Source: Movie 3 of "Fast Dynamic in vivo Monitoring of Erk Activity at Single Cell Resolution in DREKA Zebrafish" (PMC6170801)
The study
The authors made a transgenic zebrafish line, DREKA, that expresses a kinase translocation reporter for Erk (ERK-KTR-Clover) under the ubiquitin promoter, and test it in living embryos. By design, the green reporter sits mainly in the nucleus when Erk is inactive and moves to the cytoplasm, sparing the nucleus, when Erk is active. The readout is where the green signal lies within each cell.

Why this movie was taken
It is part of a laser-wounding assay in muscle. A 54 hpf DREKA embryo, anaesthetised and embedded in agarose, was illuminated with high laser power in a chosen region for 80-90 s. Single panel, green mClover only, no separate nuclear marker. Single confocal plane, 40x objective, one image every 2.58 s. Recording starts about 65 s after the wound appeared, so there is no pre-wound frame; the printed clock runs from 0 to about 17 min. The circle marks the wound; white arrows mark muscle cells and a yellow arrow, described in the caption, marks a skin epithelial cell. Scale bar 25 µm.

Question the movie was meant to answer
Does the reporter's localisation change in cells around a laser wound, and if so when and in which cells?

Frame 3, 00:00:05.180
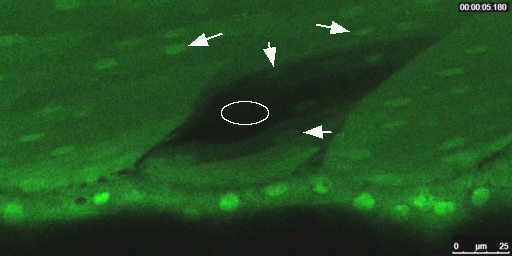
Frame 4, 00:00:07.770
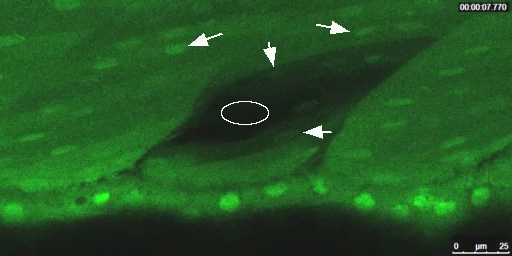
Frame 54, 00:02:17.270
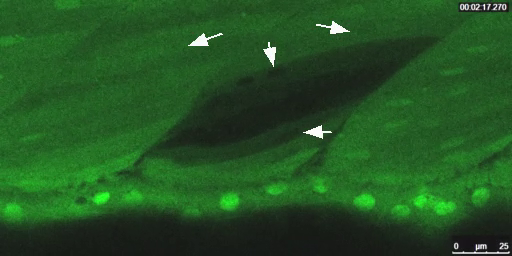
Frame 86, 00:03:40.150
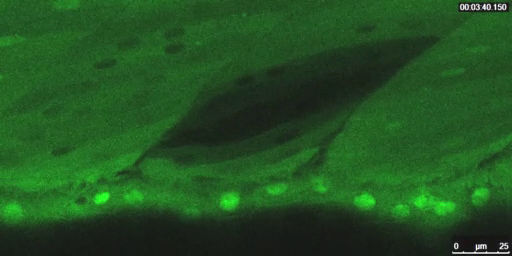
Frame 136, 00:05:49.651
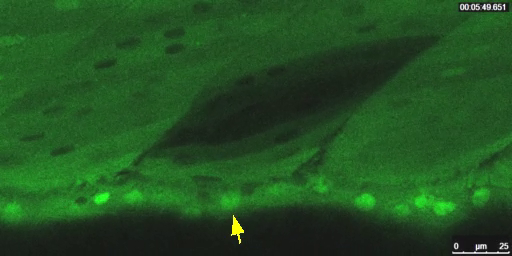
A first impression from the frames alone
Erk response is lopsided and follows the laser spot, not the whole length of the damaged fibres. Seen: spot-side nuclei 25-55 µm from the dimmed fibres turn clearly dark by about 3 min. Nuclei 10-25 µm from the same fibres across the opposite myoseptum lag by up to two minutes, end mostly blended or faintly dark, and one never shifts. Inference: if the whole leaking fibre released the cue, both flanks should respond alike. The lopsidedness suggests the cue leaves at the membrane breach near the spot, even though reporter signal is lost along the whole fibre. Alternatives are an intrinsic difference between segments, a myoseptum that is less permeable on one side, scattered laser light heating the near side, or a depth difference in one plane.

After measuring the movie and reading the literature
Wound signal favours one side, not nearest cells
After a laser injures muscle fibres in a zebrafish embryo, cells in the neighbouring segment on one side switch on Erk sooner and more strongly than cells equally far away on the other side, and in a second embryo the favoured side was the one farther from the laser spot.

What settles the cause is missing: no movie set places the spot at both ends of a fibre, images in depth, or traces the leak. The following is therefore about where Erk responds, not why.

The lopsidedness in Movie 3 is real. Muscle nuclei on both sides start equally bright. On the spot side all 15 measured nuclei lose reporter, with half-times around 155 s; across the other myoseptum 11 nuclei follow around 225 s, less deeply, and four never become clearly darker than their surroundings. At matched distance the left nucleus is earlier in 39 of 39 pairs for distance to the fibres and 18 of 18 for distance to the spot; grouping nuclei by fibre row keeps the difference. Three ROI sizes agree, and drift is negligible.

The explanation that the cue leaves at the laser spot is not supported. Three of four nuclei at the far end of the injured segment, 62-82 µm from the spot, respond by 130 s, as early as left nuclei only 43-48 µm away; the fourth is late and one of the three lies in a dimming fibre. In Movie 4, again with the spot to the left, 3 of 6 right nuclei 71-107 µm from the spot respond in the first 8 min, against 0 of 8 left nuclei, six of them 40-61 µm away. The true breach may not lie under the drawn circle.

A tempting alternative is that myosepta hold the cue back. The counts do not establish it. In Movie 7, 17 nuclei in the right neighbour but only one beyond the next septum had responded by 165 s, yet responders on the two sides share no distances, and both neighbours were about as fast as the injured segment. In Movie 3 injured-segment nuclei were earlier than left ones in only 1 of 6 pairs matched for fibre distance. Movie 4's later wave appears on both sides together. An uneven leak, or which fibres lie in the plane, fits as well.

Movies 5 and 6, with MEK blocked, show almost no shifts (0 of 70, 1 of 31 nuclei). The source paper plots the contrast, a responding left cell and a flat right cell, and attributes it to distance; by measurement distance to the injured fibres does not explain it. In ten searches I found no side-by-side comparison of neighbouring segments; the nearest opened papers are the source and PMC8175085. It is a modest lead from two lopsided wounds out of three.

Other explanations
1. Cue leaves only at the laser spot (first reader), about 10%. For: Movie 3 favours the spot side; spot distance fits better than fibre distance there. Against: points 2 and 3 above. Caveat: the actual breach may not lie under the circle.
2. Myosepta as partial barriers (one form of the best explanation, about 25% within it). For: Movie 7, at 144-165 s, 17 nuclei respond up to 52 µm in the right neighbour and 1, at 61 µm, beyond the next septum; the two far-left Movie 3 nuclei do not respond. Against: in Movie 7 the responders do not overlap in distance, and very few nuclei lie just beyond the septum, so ordinary decay with distance fits too; by 268-310 s five beyond it respond at 62-122 µm. In Movie 3 injured-segment nuclei are not earlier than left ones at matched fibre distance (1 of 6 pairs). In Movie 7 the right neighbour (74-124 s) is as fast as the injured segment (83-147 s). In Movie 4 the second wave appears on both sides at 1012-1206 s.
3. Uneven breach or leak, for example at one fibre end (the other form, about 35% within it). For: would let the favoured side change between wounds. Against: no leak site was seen.
4. Anatomical or depth difference between segments, about 20%. For: single plane; responses mixed inside one segment (Movie 4: 3 of 6 right; injured-segment nucleus (224,224) unchanged). Against: equal starting NC in Movie 3; orientation not established.
5. Scattered light or heat, about 5%. Against: Movie 4 left nuclei near the spot wait until about 1030 s.
6. Focus, bleaching or drift, about 5%. Against; with MEK inhibitors 0 of 70 and 1 of 31 nuclei cross 0.97.

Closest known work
Nearest: PMC6170801 (source, opened): same movies, describes spread by distance and non-responders. New here: at matched distance the two flanks differ, and the favoured flank is not the spot side in Movie 4.
PMC8175085 (opened, passages): zebrafish Erk KTR, vessel laser wounds and a muscle puncture video with transient Erk around the wound; no side comparison in passages read.
PMC4337632 (opened, passages): Erk waves from mouse skin wounds, parallel to the edge; different tissue.
PMC4920144 (opened, passages): larval zebrafish muscle wounds, damaged vs adjacent somites over days, Pax7/Myog cells; not Erk, not minutes.
PMC3951490 (opened, passages): myoseptum structure in trout; no wound signal or permeability test in passages read.
PMC3629559 (abstract only): wound calcium flash in fly epidermis.

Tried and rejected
Narrowed after checking: my first claim of a step at a septum at equal distance in Movie 7 rested on area fractions (29% vs 1%), but counting nuclei gave no distance overlap between responders, so it is not a matched test. Faster spread within the injured segment at matched fibre distance: 1 of 6 pairs, came out against; at matched spot distance 14 of 17, for. Spot-distance, fibre-distance and joint models do not order the flanks; adding fibre distance to segment gives the best fit (71%, AICc 255.1 vs 258.3), so fibre distance also matters. Within the left segment half-time rises with fibre distance (rho 0.65, p=0.009) but not clearly with spot distance (0.43, p=0.11). Focus, drift and bleaching rejected. A wound re-opening before Movie 4's second wave: no frame jump in the wound area, left open.

